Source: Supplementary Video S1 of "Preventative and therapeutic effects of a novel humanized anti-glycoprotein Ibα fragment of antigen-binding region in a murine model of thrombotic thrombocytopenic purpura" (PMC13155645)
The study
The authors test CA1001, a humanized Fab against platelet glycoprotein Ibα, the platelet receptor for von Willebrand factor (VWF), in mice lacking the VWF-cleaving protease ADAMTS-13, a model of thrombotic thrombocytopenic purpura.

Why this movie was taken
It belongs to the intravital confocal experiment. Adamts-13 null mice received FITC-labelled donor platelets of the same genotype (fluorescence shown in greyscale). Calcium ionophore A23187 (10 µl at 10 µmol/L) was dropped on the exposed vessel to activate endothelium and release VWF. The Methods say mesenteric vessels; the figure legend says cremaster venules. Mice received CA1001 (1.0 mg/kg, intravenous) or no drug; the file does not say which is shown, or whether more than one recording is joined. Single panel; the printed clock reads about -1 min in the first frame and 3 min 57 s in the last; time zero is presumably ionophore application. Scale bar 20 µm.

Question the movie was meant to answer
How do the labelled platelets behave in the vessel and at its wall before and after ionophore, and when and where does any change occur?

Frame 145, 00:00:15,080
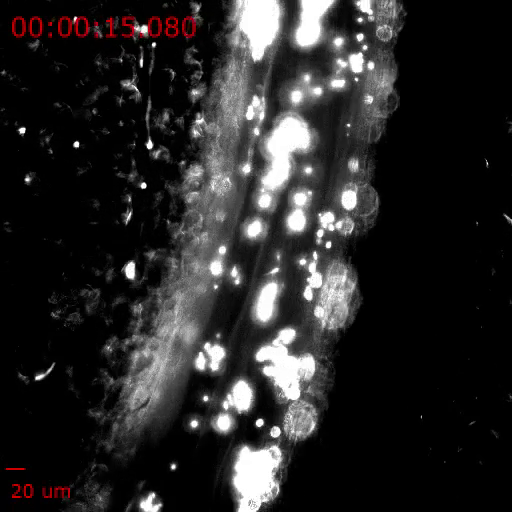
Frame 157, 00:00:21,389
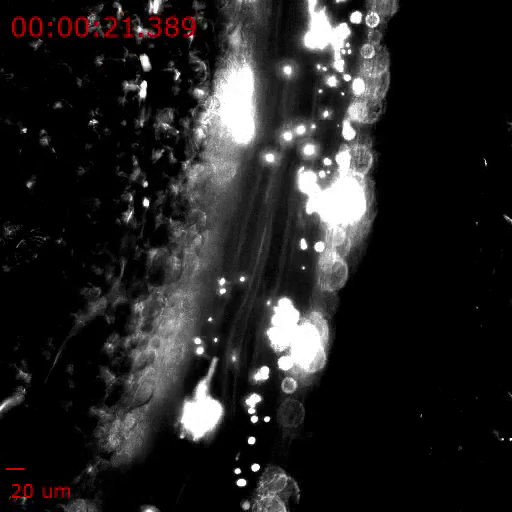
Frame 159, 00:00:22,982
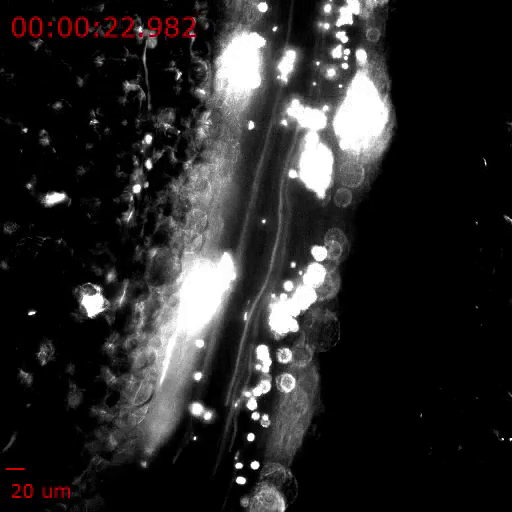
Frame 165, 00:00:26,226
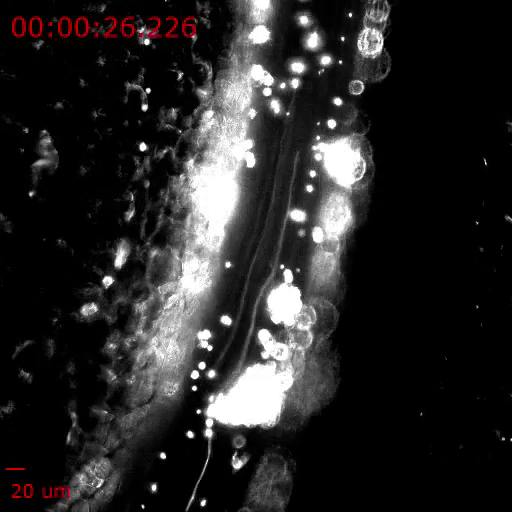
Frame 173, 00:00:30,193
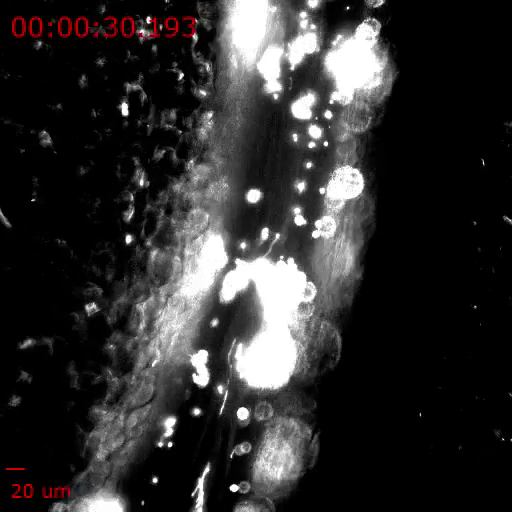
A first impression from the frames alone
Large aggregates appear within about 1 s of time zero and reach 20-60 µm by 15 s. Frames: saturated clumps lie on both walls by 0.9 s. Knowledge: a topical ionophore must first reach and load the endothelium, and exocytosis and platelet recruitment take additional time. Inference: such speed may mean the printed zero is not when the drop landed, that clumps formed upstream and arrived, that preformed surface VWF was ready in this genotype, or that ionophore activated platelets directly. The mechanism assumed in the background does not by itself explain the speed.

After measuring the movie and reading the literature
Fast clumping: printed zero may miss drop landing
In one untreated vessel, platelet clumps cover the wall within about a second of the printed zero, but the picture is already badly disturbed nearly nine seconds earlier, so the apparent instant response may not be a true reaction time to the drug drop.

The decisive test, knowing when the drop landed, cannot be run: neither the movies nor the text record it. What follows is one untreated vessel.

The burst the first reader saw is real. At printed zero almost nothing is saturated; 0.86 s later eight bright objects are present, seven on or near the right wall and one on the left, and the bright area has tripled. By 15 s it is about thirty times the value at zero. The largest saturated cores then measure about 54-67 by 35-47 µm, though saturation, merging and out-of-focus halos inflate sizes, and a low threshold gives objects over 200 µm long. Distinct images come every 0.79 s, so "about one second" is a single sampling step.

The weak point is the clock. The tissue beside the vessel keeps its texture through most of the baseline, then loses it between frames 98 and 99, at -8.66 s, and again from -4.7 to -3.1 s. The early view never returns. At zero there is no such collapse. A simple reading is that pipette or liquid reached the tissue seconds early, which would give a delay of roughly 4-9 s and need no unusual biology. I give this about 60%.

Several measurements speak against it. A similar dimming at -29 to -27 s reversed with no clumping, so a lost picture does not prove drug arrival. In the CA1001 movie the field is disturbed before zero too, but its complete jump falls exactly on zero. Thus early disturbance is seen in 2 of 2 movies, while 1 of 2 has its main jump at zero. The rise itself also begins right after zero. The first reader's refuting condition is suggested, not met.

The CA1001 movie shows no large clumps (0 of 1). Small early deposits are visible by eye, but the automated count did not clearly rise, so the idea that blockade spares the start of clumping is unproven.

Arrival from upstream is less likely: matched objects creep up the image, yet the first right-wall deposits lie at the top. Only about 17 of 85 early objects could be matched, so this is weak. Direct action on platelets cannot be separated from endothelial VWF release; the source text names both.

Figure 3 shows thrombi at 1 min and counts large ones; no text or figure defines zero or reports onset. No open paper I opened gives this latency. The cause is untested; the finding is best kept as a caution about timing.

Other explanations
1) Drop landed at zero and the response took under 1-2 s (about 25%). For: rise starts in the 0.000-0.857 s interval; the CA1001 movie's full jump is at zero. Against: earlier unrecovered disturbance and no collapse at zero in the main movie. Would need ready surface VWF or direct platelet activation; neither was tested, and wild-type or VWF-null movies do not exist here.
2) Clumps formed upstream and arrived (about 10% as main cause). For: some lumen bodies are transient. Against: matched mid-size objects creep mostly up the image (about 93% of those moving more than 3 px in frames 117-125, median -5.7 px per frame), while first right-wall deposits at frame 116 are at the top and the bottom is reached by 119, opposite to the order expected. Weak: only 20% of 85 early objects (about 17) were matched, flow direction is inferred from creep, and the deposit-time map failed.
3) Direct ionophore action on platelets: not separable; the source text names both endothelium and platelets.
4) Focus change revealing clumps (about 10% as sole cause, may contribute). For: focus or scene changes just before zero, further texture dips after +2.4 s. Against: right-hand texture is continuous at 113-117 (0.86-0.92) while bright area triples; but that region is nearly black after frame 99, so the check is limited.
These are not exclusive, so the figures do not sum to 100%.

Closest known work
Nearest opened: PMC13155645 (the source): same vessel and stimulus, thrombi at 1 min and counts of large ones; no latency. What remains beyond it is only the first-15-s time course in one vessel and the timing problem. PMC4876317 (passages opened): platelet-decorated VWF strings in mouse mesenteric venules, but ferric chloride and another genotype; no ionophore latency in the passages. PMC3843139 (passages opened): cultured endothelium; reports a delay in seconds between calcium rise and first Weibel-Palade body fusion, value not in the passages returned; no platelets. PMC5558267 (passages opened): VWF release and strings in culture; no useful latency. PMC6053440 (passage opened): red cell-VWF binding; no ionophore timing found. Older ADAMTS13-null ionophore papers are recalled leads only; two guessed ids were not in the open collection and searches did not return them.

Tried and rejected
Duplicate frames (about one in three) removed before timing. Splice exactly at zero: rejected, vessel and right-hand texture continuous at 113-117. Display bloom: sizes remeasured at four thresholds. Static-spot onset as a clock for the drop: rejected, equal spots occur in baseline. Automated count of early deposits in the CA1001 movie: did not clearly rise. Wall-by-wall deposit-time map: failed on an index error and was not rerun, so top-to-bottom order rests on object lists.

